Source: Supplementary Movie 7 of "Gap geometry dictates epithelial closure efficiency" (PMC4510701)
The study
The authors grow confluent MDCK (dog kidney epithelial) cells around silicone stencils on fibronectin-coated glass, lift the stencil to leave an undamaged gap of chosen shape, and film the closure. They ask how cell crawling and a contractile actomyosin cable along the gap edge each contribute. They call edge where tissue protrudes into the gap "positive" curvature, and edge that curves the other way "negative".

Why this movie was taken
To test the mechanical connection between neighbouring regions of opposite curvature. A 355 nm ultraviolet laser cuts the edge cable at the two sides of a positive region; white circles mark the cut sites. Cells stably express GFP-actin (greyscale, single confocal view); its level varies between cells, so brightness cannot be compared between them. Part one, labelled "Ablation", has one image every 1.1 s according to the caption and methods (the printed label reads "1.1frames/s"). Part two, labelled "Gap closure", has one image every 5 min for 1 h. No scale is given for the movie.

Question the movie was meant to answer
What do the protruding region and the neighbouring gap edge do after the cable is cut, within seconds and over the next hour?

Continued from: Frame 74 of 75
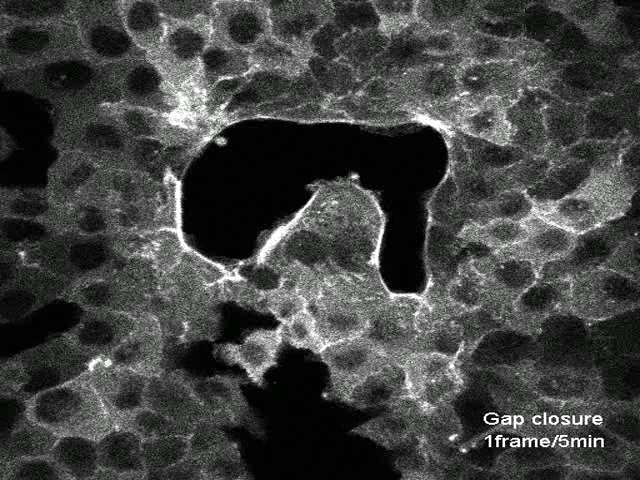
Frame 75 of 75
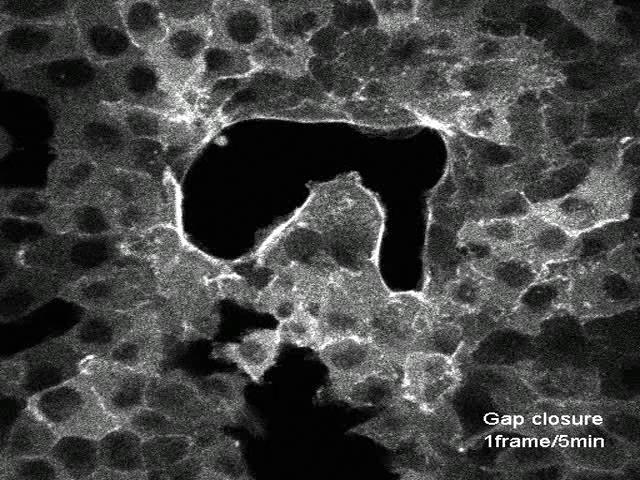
The cells at the vertex of the first-cut bay close their cable into a smooth concave arc. A nearly continuous actin line now runs along the margin from bay wall to peninsula flank. Last time's branched node is left inside the tissue as a short, separate bar, so the connection at the margin formed ahead of it. The thin sheet had already reached about this position, which favours crawling first and bundling at the new front afterward. The bar may be an old cable segment retained at a cell contact. On the wall facing the tip, the thin lamellipodium beyond the cable persists and edges forward.

The flank's thick actin slims beneath a low fringe, while the tip fills in slightly between two small corner ruffles.

After an hour the gap has lost about 44% of its area but remains open. The tip advanced about 13% of the gap's width, some nine-tenths of it in the first 40 minutes, and nearly stopped after both flank cables looked rebuilt. The bay floors advanced 12% and 18%, so the peninsula is still almost as tall as at the start. Local release of restraint followed by repair fits this, but renewed tension was never tested by another cut.

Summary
MDCK edge cells close a gap by crawling on lamellipodia and by tensing an actomyosin cable linked from cell to cell. In other work, crawling dominates where tissue protrudes and cable contraction where the edge is concave [PMC12527913]. Before cutting, the edge was steady. The first cut, at about 21 s, opened a notch within one image. The cut point settled in about 6 s, while the margin toward the bay crept back for some 30-40 s. The second cut, at about 59 s, gave a smaller, quicker recoil. Tip and bay floors held still, probably through adhesions and neighbouring cells.

In the 5-minute series, the tip spread a broad lamellipodium in the first interval, beside a kinked actin remnant, while lamellipodia also spread on the bays' far walls. Actin lines reappeared on the flanks from 10-15 min and looked largely rebuilt by about 30 min. The tip kept advancing until about 40 min, then nearly stopped. Both bay floors moved forward throughout. The first-cut bay lost its corner line at 50 min and regained a smooth arc by 60 min. The gap lost about 44% of its area and stayed open.

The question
Largely answered for shape, only partly for mechanism. Within seconds, the cut flanks retreated by about 0.5-2% of the gap's width, locally (frames 20-50 and 55-61). This fits stored tension, although laser damage could contribute. Neither tip nor bay floors moved, so long-range coupling is not shown on this timescale. Over the hour, the tip advanced about 13% of the gap's width (frames 63-75) and the two bay floors about 18% and 12%, so the peninsula stayed almost as tall as at the start. In the study's uncut gaps with a similar protrusion (Movies 1 and 2), the bays rose almost level with the tip within an hour, while the tip's body hardly advanced. The cuts therefore probably freed the tip and slowed the bays relative to it. The comparison is between separate experiments, without matched scale or starting times; cable repair and an unknown delay between the two parts also prevent a firm estimate.

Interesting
1. Lamellipodia extend past a bright cable on the first-cut flank with little net advance (frame 70), and the tip nearly stops only after both flank lines have rebuilt (frames 71-75). Repaired cables may again restrain protrusion. The order of events is fairly sure, the cause a guess; crowding of the gap or weaker crawling could also slow the tip. Test by cutting again after repair, with labelled myosin and z-stacks.

2. The first-cut bay's new arc lies ahead of a leftover actin bar (frames 74-75). Cells may crawl, build a new cable at the front and leave the old segment at a contact. Confidence is moderate, given focal changes. Test with photoconverted actin and junction markers, filmed faster.

3. The middle of the wall facing the tip barely advances despite its actin line, and only in the last 10-15 min does its second-cut side spread a thin lamellipodium past the cable (frames 73-75). Low curvature may give the cable little forward pull, leaving crawling to move this edge. The difference is fairly sure, the cause uncertain; neighbouring tissue could resist. Test with traction-force imaging and uncut stencils of varied wall curvature.

